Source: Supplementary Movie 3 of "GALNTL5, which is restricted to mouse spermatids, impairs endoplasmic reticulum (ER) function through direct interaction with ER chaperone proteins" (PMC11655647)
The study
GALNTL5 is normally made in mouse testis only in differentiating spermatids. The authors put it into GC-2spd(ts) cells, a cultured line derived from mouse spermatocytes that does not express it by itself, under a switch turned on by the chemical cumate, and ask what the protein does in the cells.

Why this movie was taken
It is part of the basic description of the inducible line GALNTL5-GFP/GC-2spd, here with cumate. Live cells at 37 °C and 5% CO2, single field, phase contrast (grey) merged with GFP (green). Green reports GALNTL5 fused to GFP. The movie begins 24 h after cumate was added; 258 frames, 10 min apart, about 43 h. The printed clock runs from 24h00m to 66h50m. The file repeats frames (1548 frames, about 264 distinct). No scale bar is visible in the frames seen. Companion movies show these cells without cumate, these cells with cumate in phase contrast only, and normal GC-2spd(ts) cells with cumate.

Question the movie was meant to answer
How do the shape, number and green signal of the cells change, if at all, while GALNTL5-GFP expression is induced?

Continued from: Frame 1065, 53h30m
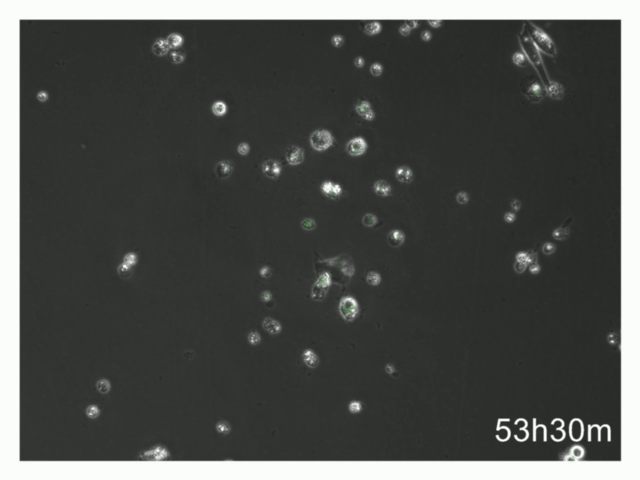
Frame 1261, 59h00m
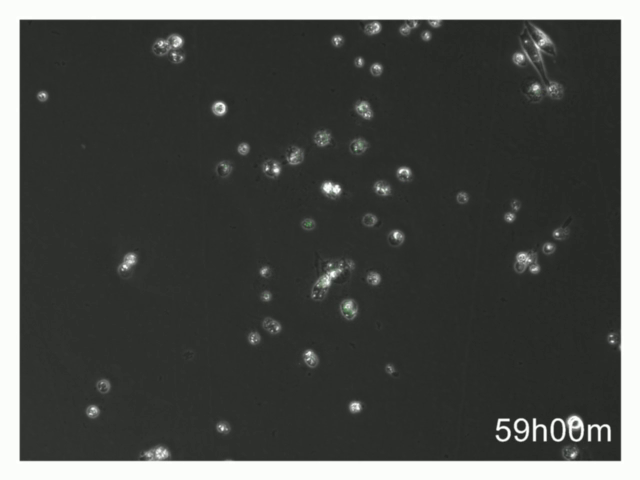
The central islands have now lost their last flat cell, and the cells that rounded most recently are passing into what looks like secondary necrosis. The broad lower-island cell becomes granular and contracts through 56h30m, then by 57h10m shows a clear, rounded bulge beside condensed granules, which leave a shrunken remnant. Its right-hand neighbour stays a refractile ball until about 55h50m, then by 56h10m is a clear body with a compact bright clump, probably because its membrane fails and water enters. It later shrinks, but GALNTL5-GFP remains in granular patches, which fits aggregated or membrane-bound protein, though autofluorescence in dead cells is possible.

The two rounded upper-island cells dull and shrink over the first one to two hours, so their loss of anchorage led to probable death.

Two spindle cells at the upper right still hold their shape, without obvious GFP. Their survival fits expression-linked toxicity, but dim peripheral signal and only two cells make that weak evidence. Beneath the clock, the lower, GFP-positive body swells and empties by about 54h40m while its intact, refractile partner floats free, so the pair end differently and neither respreads.

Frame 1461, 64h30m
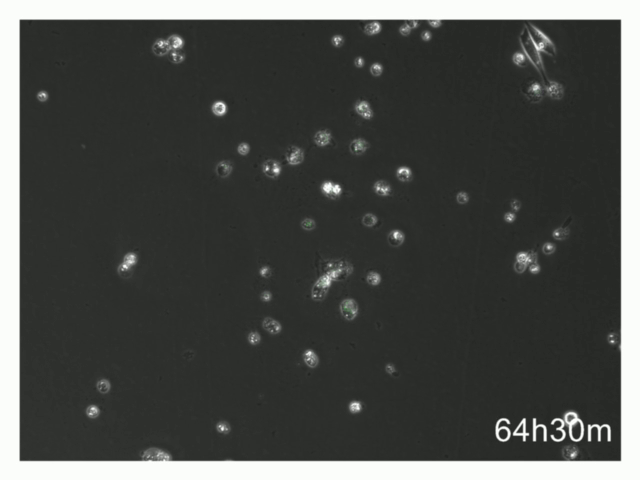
The culture has mostly passed from active dying into a static field of remnants. Most rounded bodies keep the same place and outline for five and a half hours, with no respreading or visible division, so cortical contraction and blebbing have largely stopped, as expected once ATP runs out.

One late change is still progressing. The refractile, lobed body at the lower edge dims by about a quarter, most clearly at the end, without spreading wider, and its brightness gathers into granules at its base. That probably reports slow membrane failure and condensation, not swelling. The lower-island remnants change only slightly.

GALNTL5-GFP persists as patches in the largest lower-island remnant. In the small GFP-positive oval, the area still detectable drifts down by about a quarter, too close to the detection limit to separate protein loss from bleaching. Persistence now reports retention in dead material, not continuing synthesis.

The two upper-right spindle cells remain elongated and attached, reshaping slightly, without obvious GFP. They remain the clearest survivors, but still cannot establish that expression kills the others.

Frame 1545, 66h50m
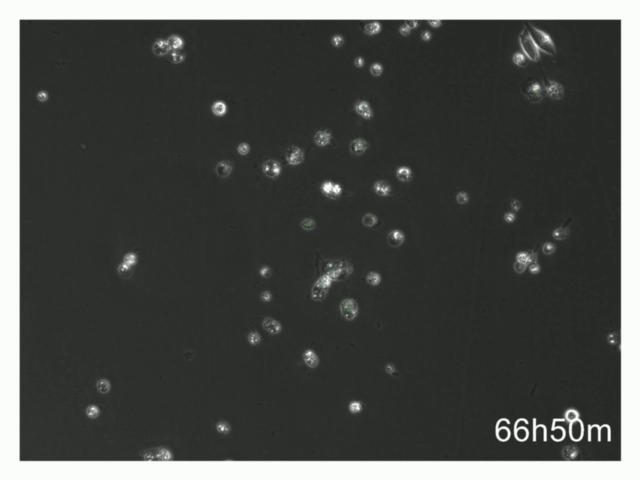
The two upper-right spindle cells are still alive and mechanically active, but one is now losing part of its grip. The left cell's body draws up from its long tail gradually from about 65h10m, leaving a thin strand to the granular bodies below, and by 66h10m it is a shorter, broader spindle. The strand thins and is almost lost by the end. Its tail adhesion is probably giving way under actomyosin tension. This could be ordinary motility or the start of the contraction that preceded death elsewhere; its partner stays elongated.

The lower-edge dying body rearranges into a dim granular part and a brighter lobe without clearly shrinking. The other remnants barely change. GALNTL5-GFP patches persist, with flicker too irregular to indicate turnover.

Over the movie, cells round, fragment or lyse without an established division, leaving almost no spread cells. This fits GALNTL5-GFP toxicity, but imaging stress or cumate could contribute; the companion controls must separate them.

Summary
In this line, cumate permits transcription of GALNTL5-GFP in spermatocyte-derived cells that normally lack it. At 24h00m most cells were spread, in islands or as spindles, and nearly all central ones already carried diffuse fusion protein. From about 24h20m cells pulled in their edges and rounded one by one, probably as cortical tension overcame adhesion. Some blebbed (from 25h50m), suggesting apoptosis; many later swelled, lost refractility and became granular, probably as membranes failed. A few respread, one at the lower right after more than five hours as a sphere, but all of those followed contracted again by 48h00m. The upper island lost its last flat cells by 50h10m and the lower island by 57h10m. By 66h50m nearly all cells were compact remnants, with two spindle cells still spread at the upper right. I established no division. Diffuse GFP faded from spread cells over the first four hours; patches stayed in some cells and remnants. The companion movies tie the loss to induction in this line, but the death pathway was not measured.

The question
Largely answered. Shape changes clearly: spread cells at 24h00m contract, round and bleb or lyse, with few flat cells left by 47h00m and two spindles at 66h50m. The number of attached, spread cells falls steeply, although remnants stay in place, so counting bodies would hide the loss. GFP shows no sustained rise. Its early drop is partly haze, but signal above local background also fades, by half or more in most spread cells between 25h00m and 28h10m, and later bright spots partly reflect compaction, so protein level cannot be read. For the same reason, a dark cell was not a GFP-negative one: several that died dark had shown diffuse signal in the first hour, so whether expression predicts death cell by cell is untested. The controls narrow the cause. Without cumate this line fills most of the free space in 72 h; parental cells with cumate also divide and become crowded over about 47 h, with some rounded bodies. Neither culture collapses, so cumate or handling alone is not enough. Induced cells filmed in phase contrast only also contract and round without filling the space, so GFP excitation is not required. More elongated, attached cells remain there at 72 h than here, however, so light may add to the damage. None of these movies separates GALNTL5 from GFP overexpression.

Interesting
1. No established division occurred in 43 h, despite free substrate. In the parental movie, rounded cells split and respread within about two hours, so repeated normal divisions would have been seen here. Cells may arrest before dying; I am fairly sure, though the lower-right cell could have attempted an abnormal mitosis. In other work this line carries temperature-sensitive p53 that is partly nuclear at 37 °C (PMC3192157), a possible contributor. EdU labelling, p53 knockdown and temperature comparison, with and without cumate, would test this.

2. Contraction was sometimes reversible: the cell right of the upper island shortened and lengthened repeatedly (25h00m-46h10m) before rounding, and the lower-right sphere partly respread (40h00m-42h00m). Adhesion failure may precede commitment to death. The shape changes are certain, the interpretation tentative. Paxillin imaging, ROCK or caspase inhibitors, and a caspase reporter with a membrane-integrity dye would order the steps.

3. One lower-island cell kept a compact GFP patch while spread (24h00m-46h40m), and patches remained in dead material. This could be protein held in the Golgi or ER, or aggregated, with secretory stress contributing to death. The patch is clear, its identity unknown. Golgi and ER markers, FRAP, ER-stress reporters and a GFP-only line would distinguish these.

